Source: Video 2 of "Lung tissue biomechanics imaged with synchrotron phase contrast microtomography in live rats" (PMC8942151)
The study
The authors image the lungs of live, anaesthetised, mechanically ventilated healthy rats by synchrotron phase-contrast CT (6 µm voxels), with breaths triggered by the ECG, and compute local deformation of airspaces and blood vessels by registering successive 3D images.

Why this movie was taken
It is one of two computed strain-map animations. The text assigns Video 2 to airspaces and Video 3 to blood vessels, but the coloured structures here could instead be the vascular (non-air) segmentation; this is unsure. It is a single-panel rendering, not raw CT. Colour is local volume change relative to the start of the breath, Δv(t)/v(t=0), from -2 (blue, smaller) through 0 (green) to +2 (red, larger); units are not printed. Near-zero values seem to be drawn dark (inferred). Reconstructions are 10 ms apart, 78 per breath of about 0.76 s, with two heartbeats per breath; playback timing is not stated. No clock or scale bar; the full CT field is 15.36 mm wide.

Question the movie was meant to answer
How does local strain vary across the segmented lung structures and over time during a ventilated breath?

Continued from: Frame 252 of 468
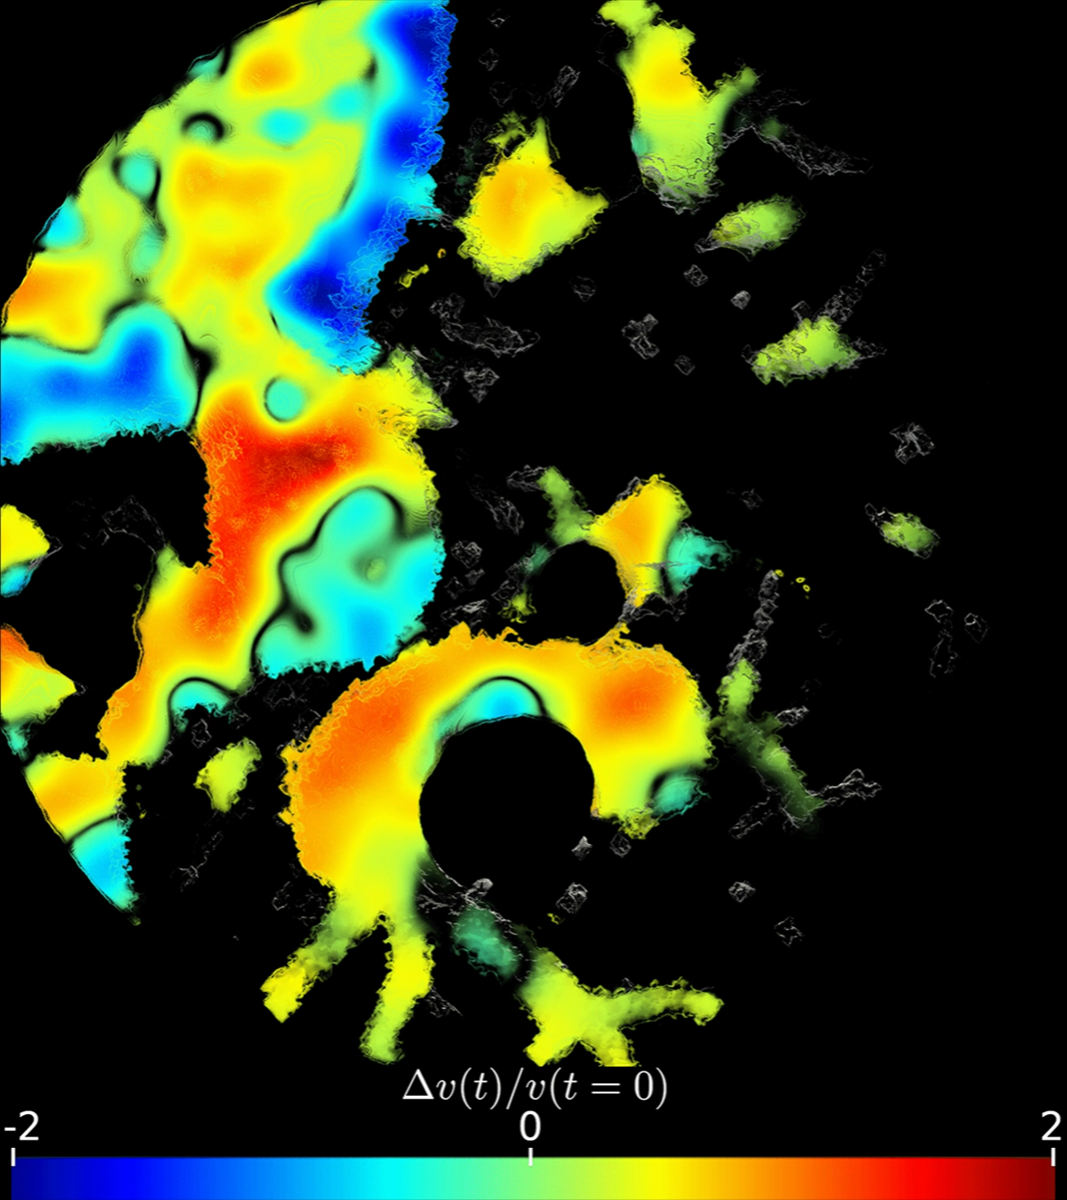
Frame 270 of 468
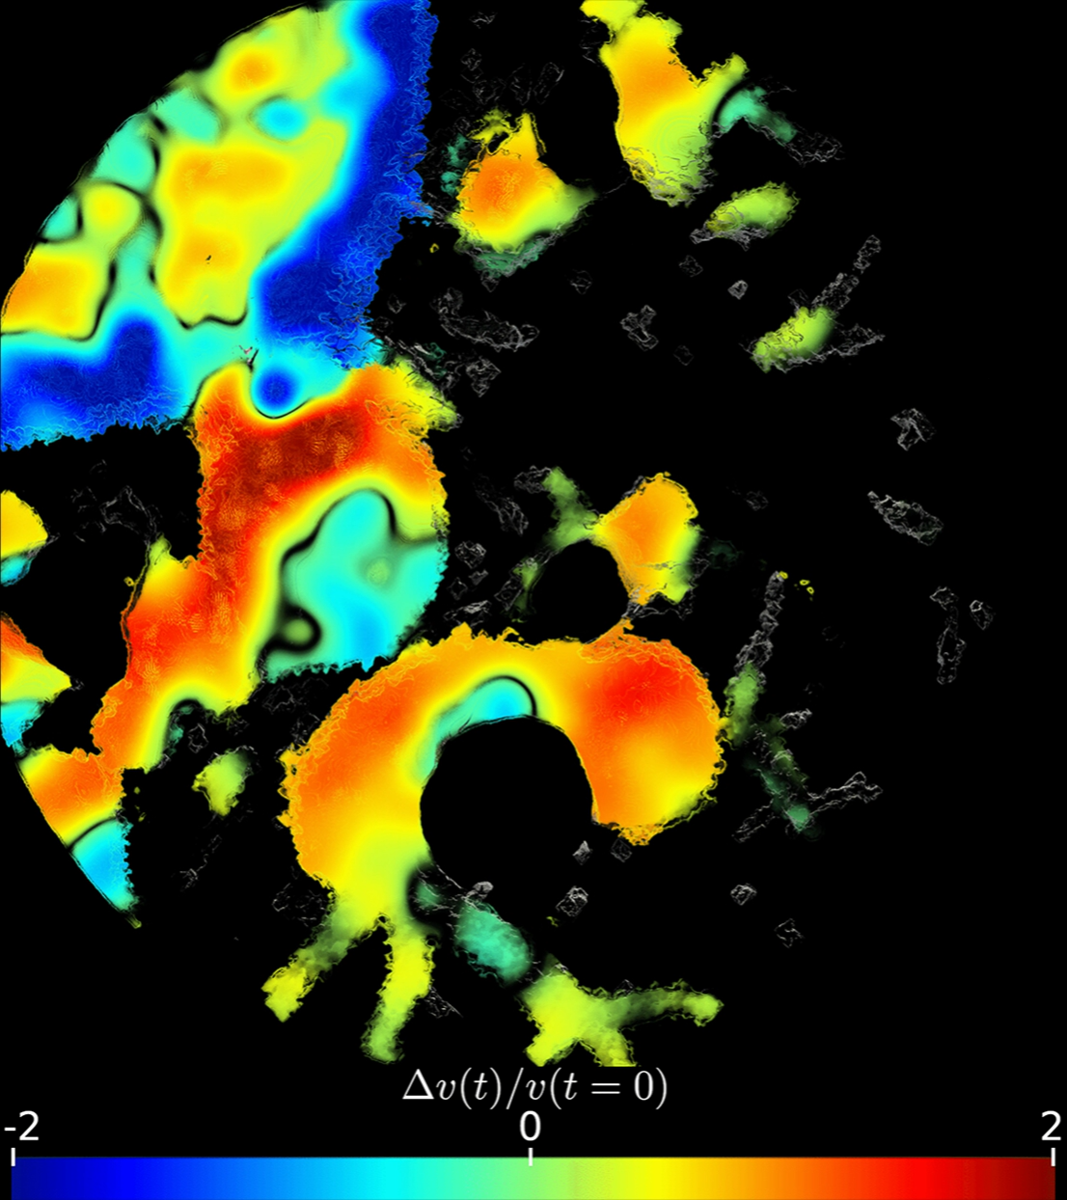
The second beat's load deepens over about 30 ms as ejection continues. The heart loses more apparent volume along its margins and its border retreats by about 0.34 mm, while the rim of the rounded structure swells along most of its length. The far arm now gains most, its CT cross-section rising by about a fifth, and a shrunken patch at its tip gives way to expansion within one step. The heart-side arm rises much less. Arterial filling of the far arm explains this contrast well, though traction from the retreating heart could add to it.

Expansion again favours large vessels: the lower branches hold most of their modest gain, but the lateral branch and a peripheral profile fade toward baseline, and a side branch of the distant upper vessel shows loss. The lung is also starting to deflate, since the companion airspace map turns down from about 430 ms, so early deflation or stretching of these thin branches could contribute.

The corridor between the heart and the swollen rim closes midway through this phase as compression bridges it; this looks more like a moving strain boundary than an anatomical channel.

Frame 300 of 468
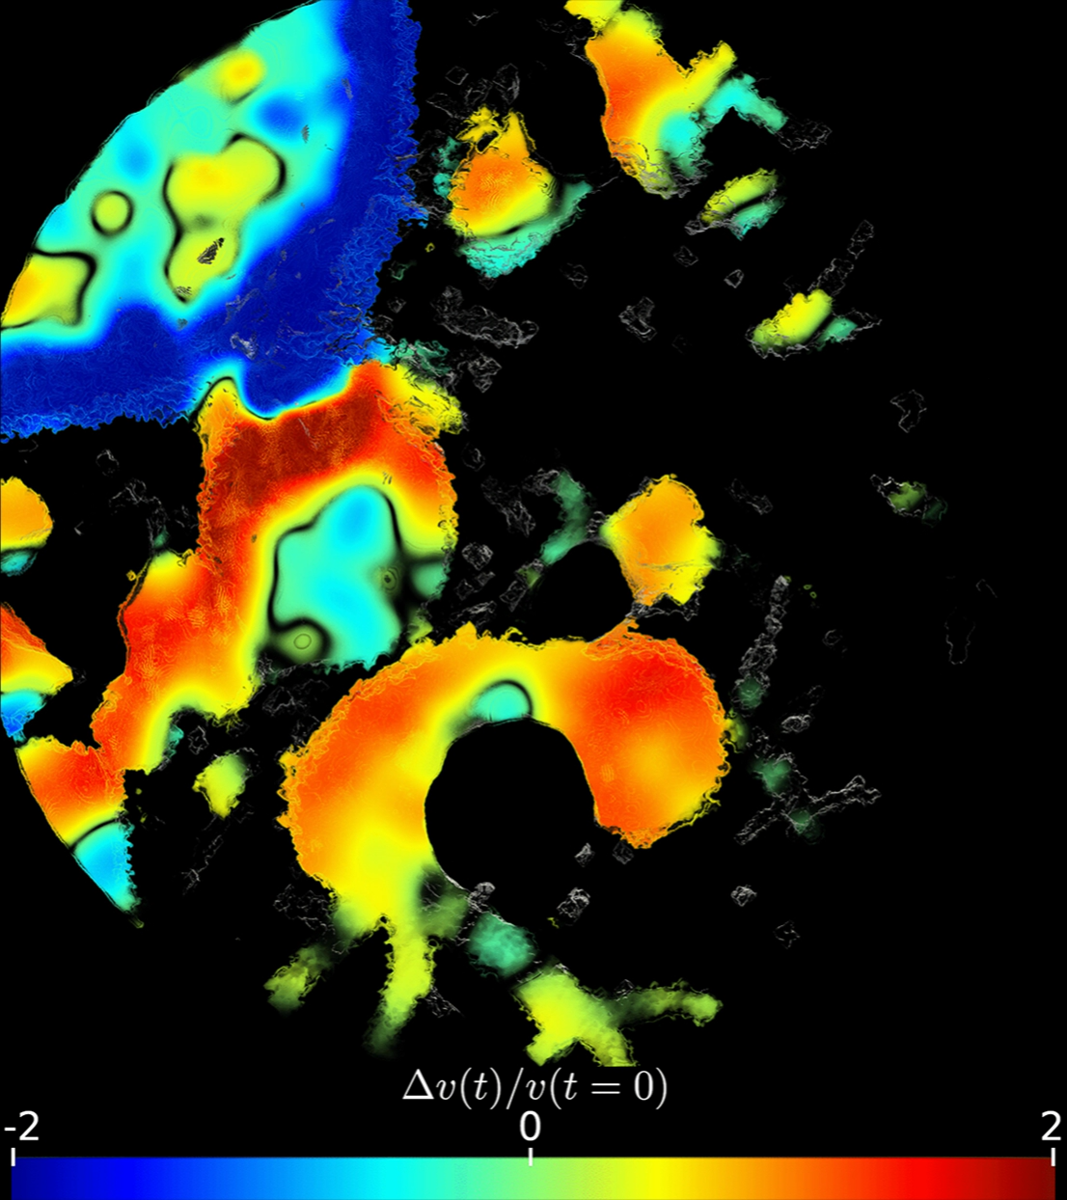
The second beat repeats the first beat's late loading: the heart loses more apparent volume and draws about 0.36 mm further from the lung, as ejection continues. Its separate marginal deficits join along the swollen rim of the rounded structure, largely in one step, then deepen slowly as the expanded interior breaks into islands. The far arm reaches its second peak near 500 ms, with a CT cross-section matching the first beat's, and the heart-side arm fills more slowly.

The retreating surface seems to pull on the wider lung. The distant upper vessel shifts toward it, gaining on its near side and losing on its far side, and two peripheral profiles split likewise. Shear across tethered vessels, or a registration field spanning wall and lung, could produce these pairs. Similar splitting about one heartbeat earlier came while the lung was inflating; now the companion airspaces are falling quickly, so cardiac traction is the better shared explanation.

Two lower branches lose gain toward their tips while their neighbour holds, so deflation or thinning under traction are both possible.

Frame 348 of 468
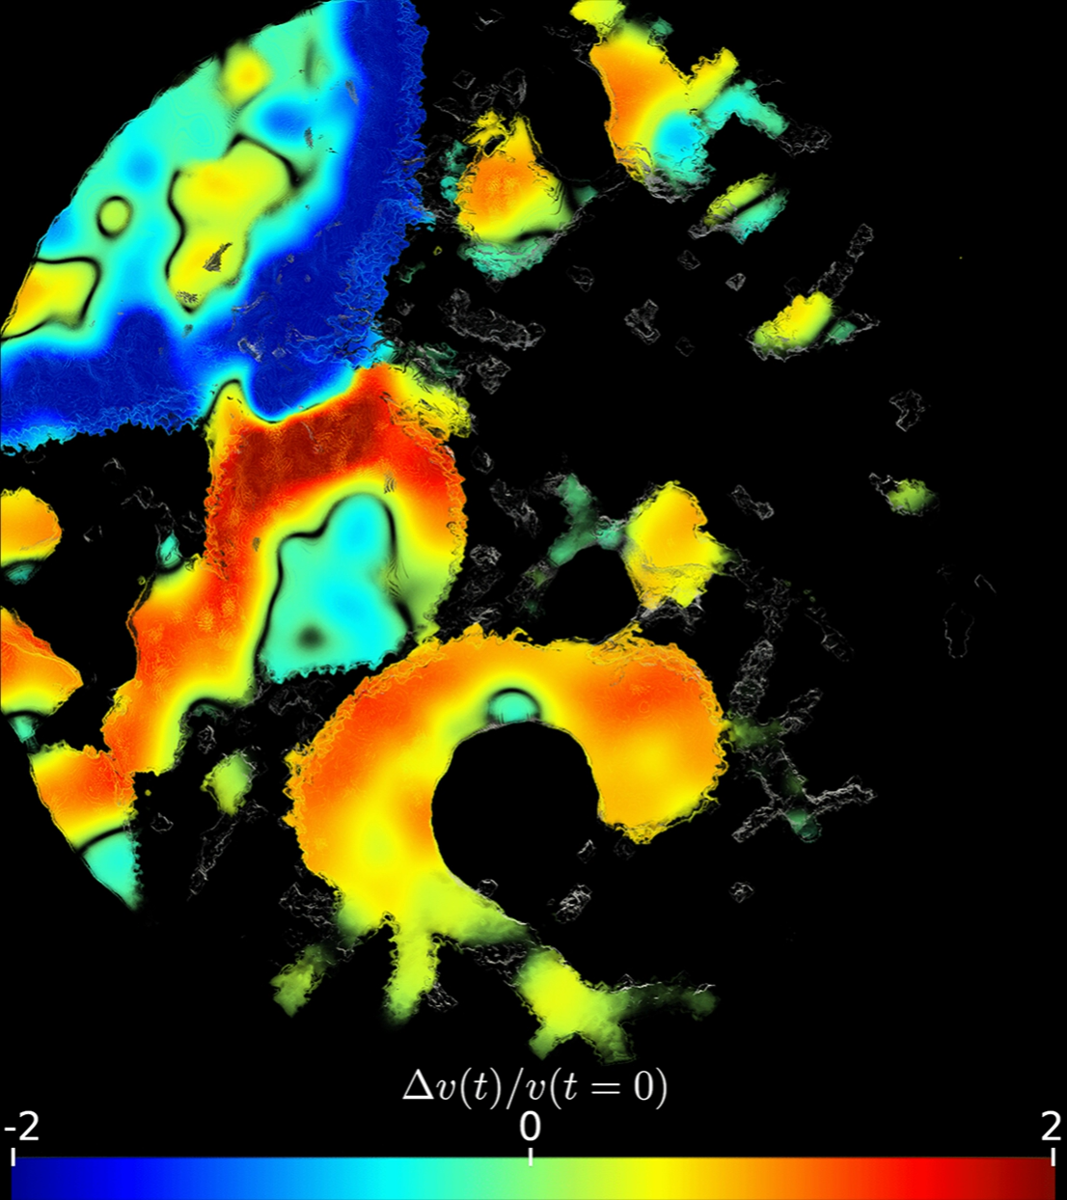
The second beat's central load reaches a plateau and then starts to release, probably as ejection ends and the heart begins to relax. The heart's border is deepest near 530 ms and stays withdrawn, with its marginal deficits barely changing, then bulges back in roughly the last 10 ms step as the nearby vessels shift outward with it.

The two arms around the bronchus part company again. The far arm holds its peak briefly and then loses about a seventh of its CT cross-section, as an artery past its systolic peak would. The heart-side arm enlarges on CT until about 570 ms while its mapped strain hardly changes, as a vein filling behind a closed inflow valve would. Before the heart turns, its base and the small branch below the bronchus pass from mild loss to gain and join the expanding tree, though the lateral side branch fades.

The first beat ended with the same recruitment about 380 ms earlier, then during inflation and now while the companion airspaces deflate. Venous filling therefore explains what the two beats share, although the weaker recruitment of the lower branches this time leaves room for inflation's help in the first.

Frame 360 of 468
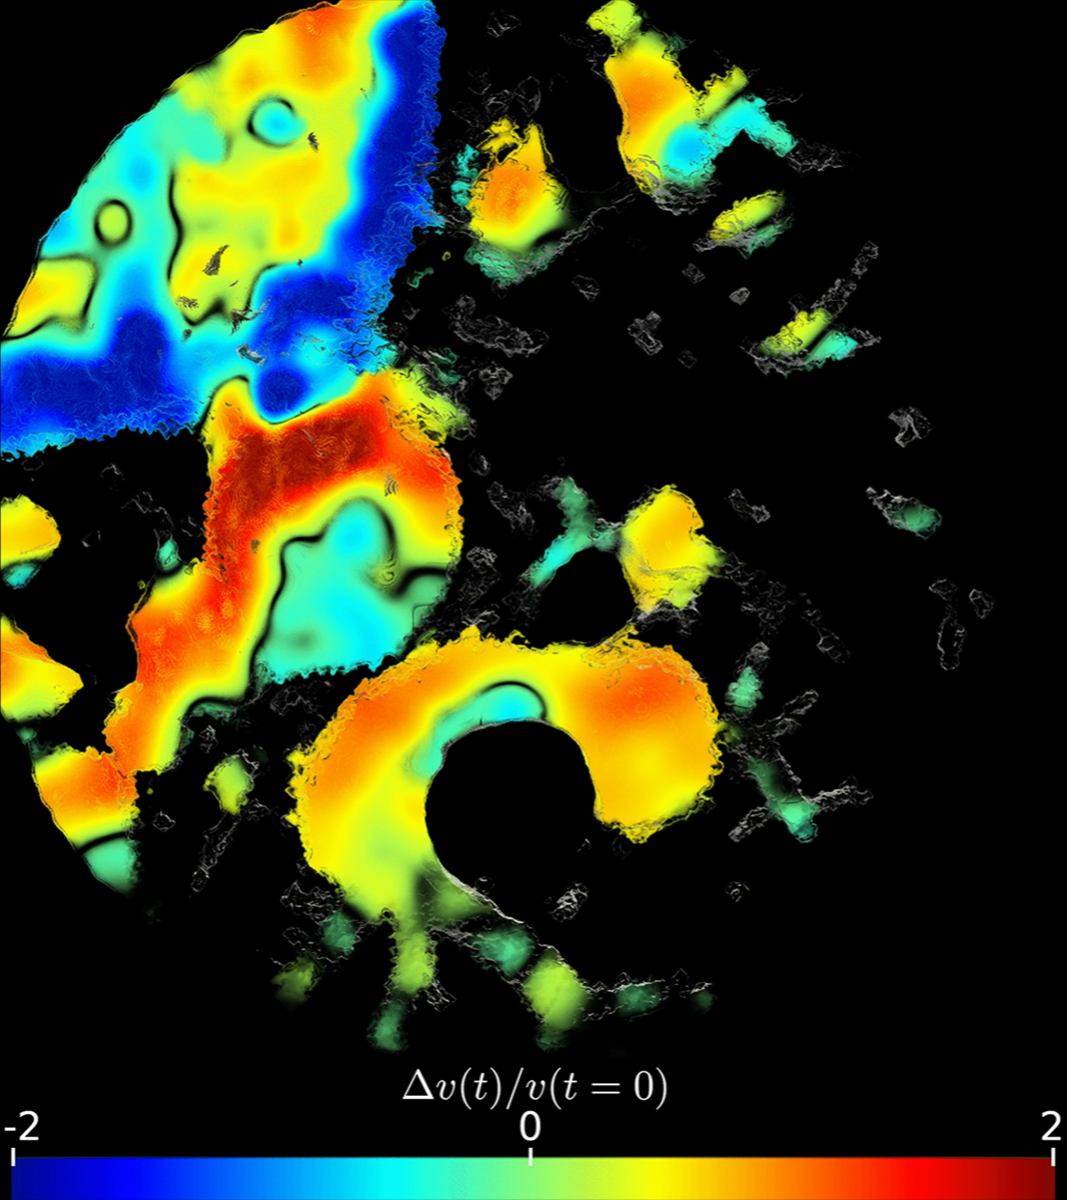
The ventricles probably relax and begin to refill, and the veins empty into them. Over two steps, about 20 ms, the heart bulges back toward the lung by about 0.3 mm, its shrunken margin thins and fragments near the rounded structure, and its interior swings from mixed strain to broad gain.

The heart-side arm loses about a tenth of its CT cross-section. The tree below the bronchus, which joins it, breaks into patches of gain and loss mostly in the second step, after the heart has started to move, and lateral and peripheral branches turn to loss. This repeats the first beat's early diastole, so venous emptying is the likelier cause, with released traction also possible. The far arm declines only slowly. The rim of the rounded structure and the outer wall of the crescent hold most of their gain, so relief is uneven.

The compressed strip along the bronchus grows again, as it did one beat earlier, although the lung is now deflating and the airway's calibre barely changes. A vein narrowing beside a stiff airway could produce it.

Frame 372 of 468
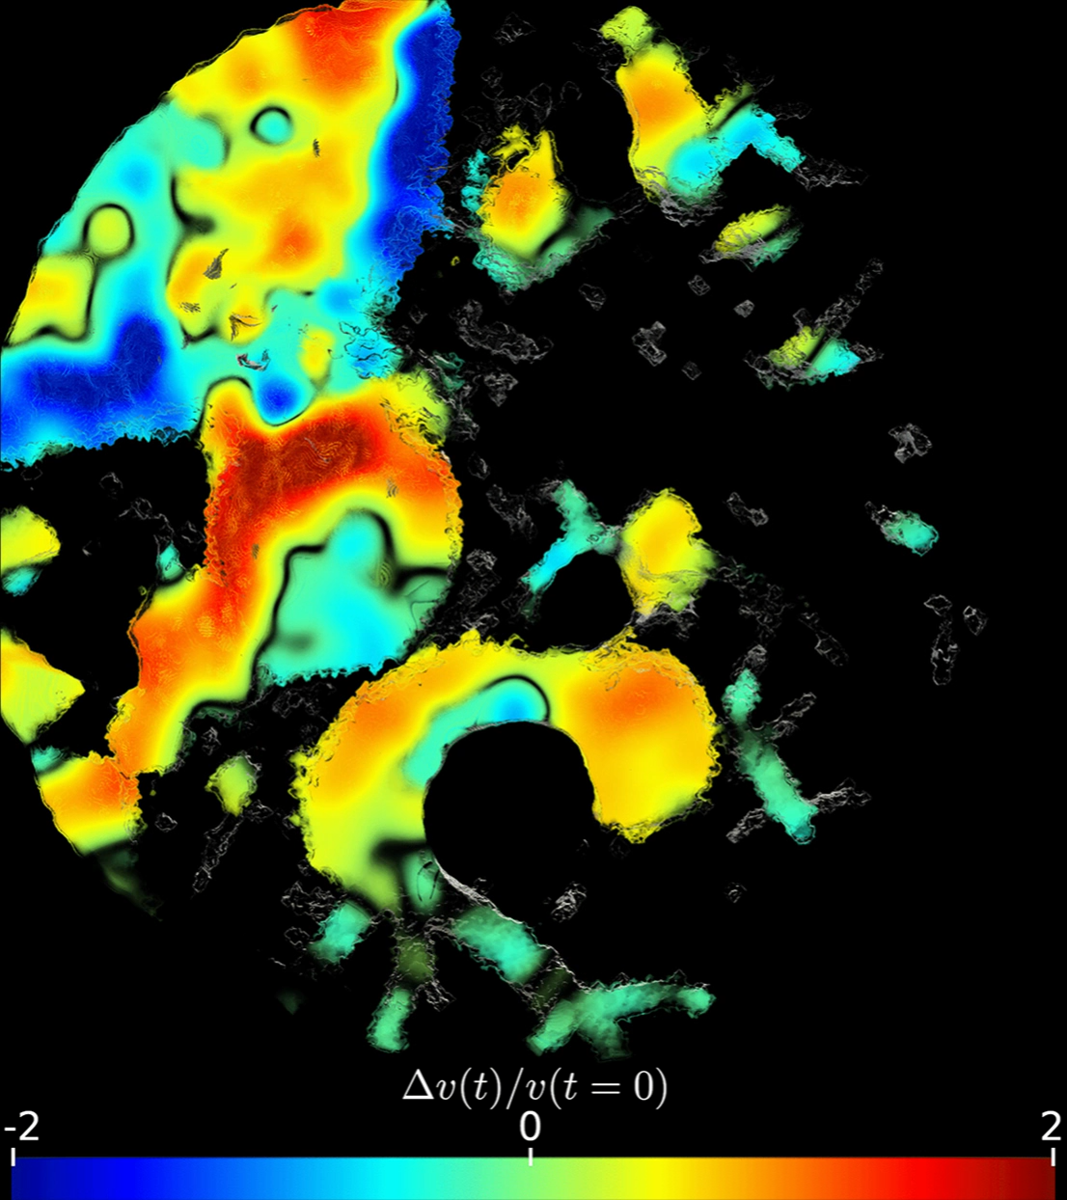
The heart's rapid refilling continues, and the small branches drop below their starting volume. Over two steps, about 20 ms, the heart's border advances another 0.25 mm toward the lung and its interior gain strengthens. The deep deficit bridging it to the rounded structure fades to mild loss, with islands of gain appearing in the second step.

The tree below the bronchus turns almost wholly to mild loss, mostly in the first step, and the base of the heart-side arm follows, while that arm goes on shrinking on CT. Lateral and peripheral branches also show more continuous loss. Veins drained by a refilling heart would behave this way. Squeezing or stretching by the rebounding heart could contribute, and so could deflation, since the companion airspaces are well below their peak and these branches fall further than after the first beat.

The far arm and the rim of the rounded structure keep most of their gain, and so does the crescent's outer wall, so the loss is not a general emptying of the vessels.

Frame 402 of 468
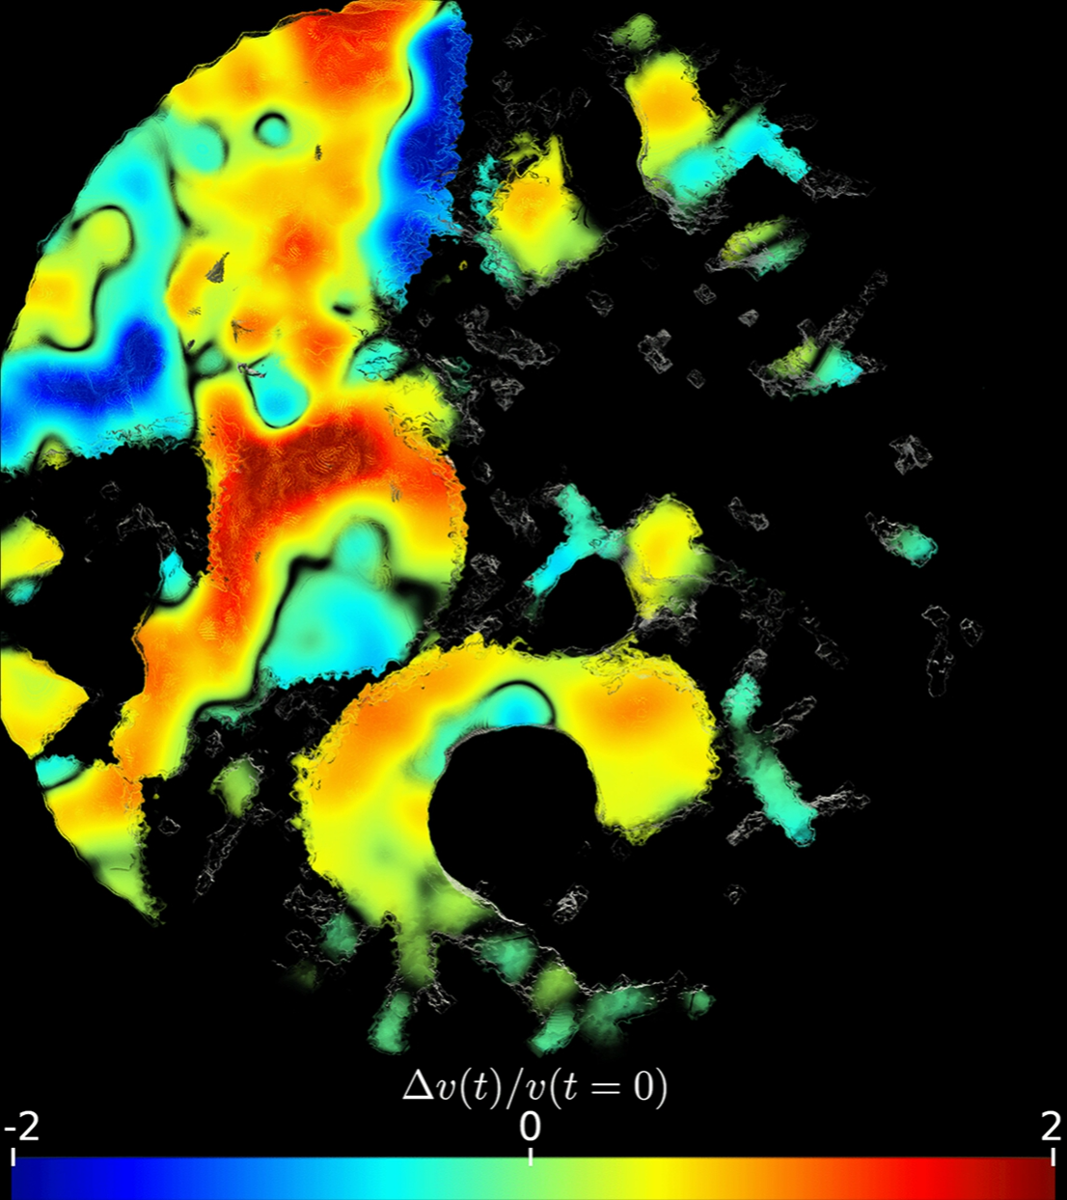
The heart's refilling slows into mid-to-late diastole. Over about 50 ms its border advances roughly 0.25 mm, at less than half the earlier speed, as its shrunken margin thins. Its compressed bridge to the rounded structure is largely replaced by gain in the first 20 ms or so, then changes little. The first beat formed the same corridor about 390 ms earlier, so it recurs with the heart's cycle, though it may still be only a strain boundary.

The heart-side arm stops emptying and fills slightly, by a few per cent on CT. Its base below the bronchus passes early from mild loss to gain, and its nearest branches then drift toward baseline, with patches of gain. Veins filling from the lung between early emptying and atrial contraction would do this. Because the branches recover while the heart stays bulged outward, sustained squeezing by it fits less well. The lateral branch stays reduced, the far arm continues its slow arterial-type decline, and the rim of the rounded structure stays near its peak.

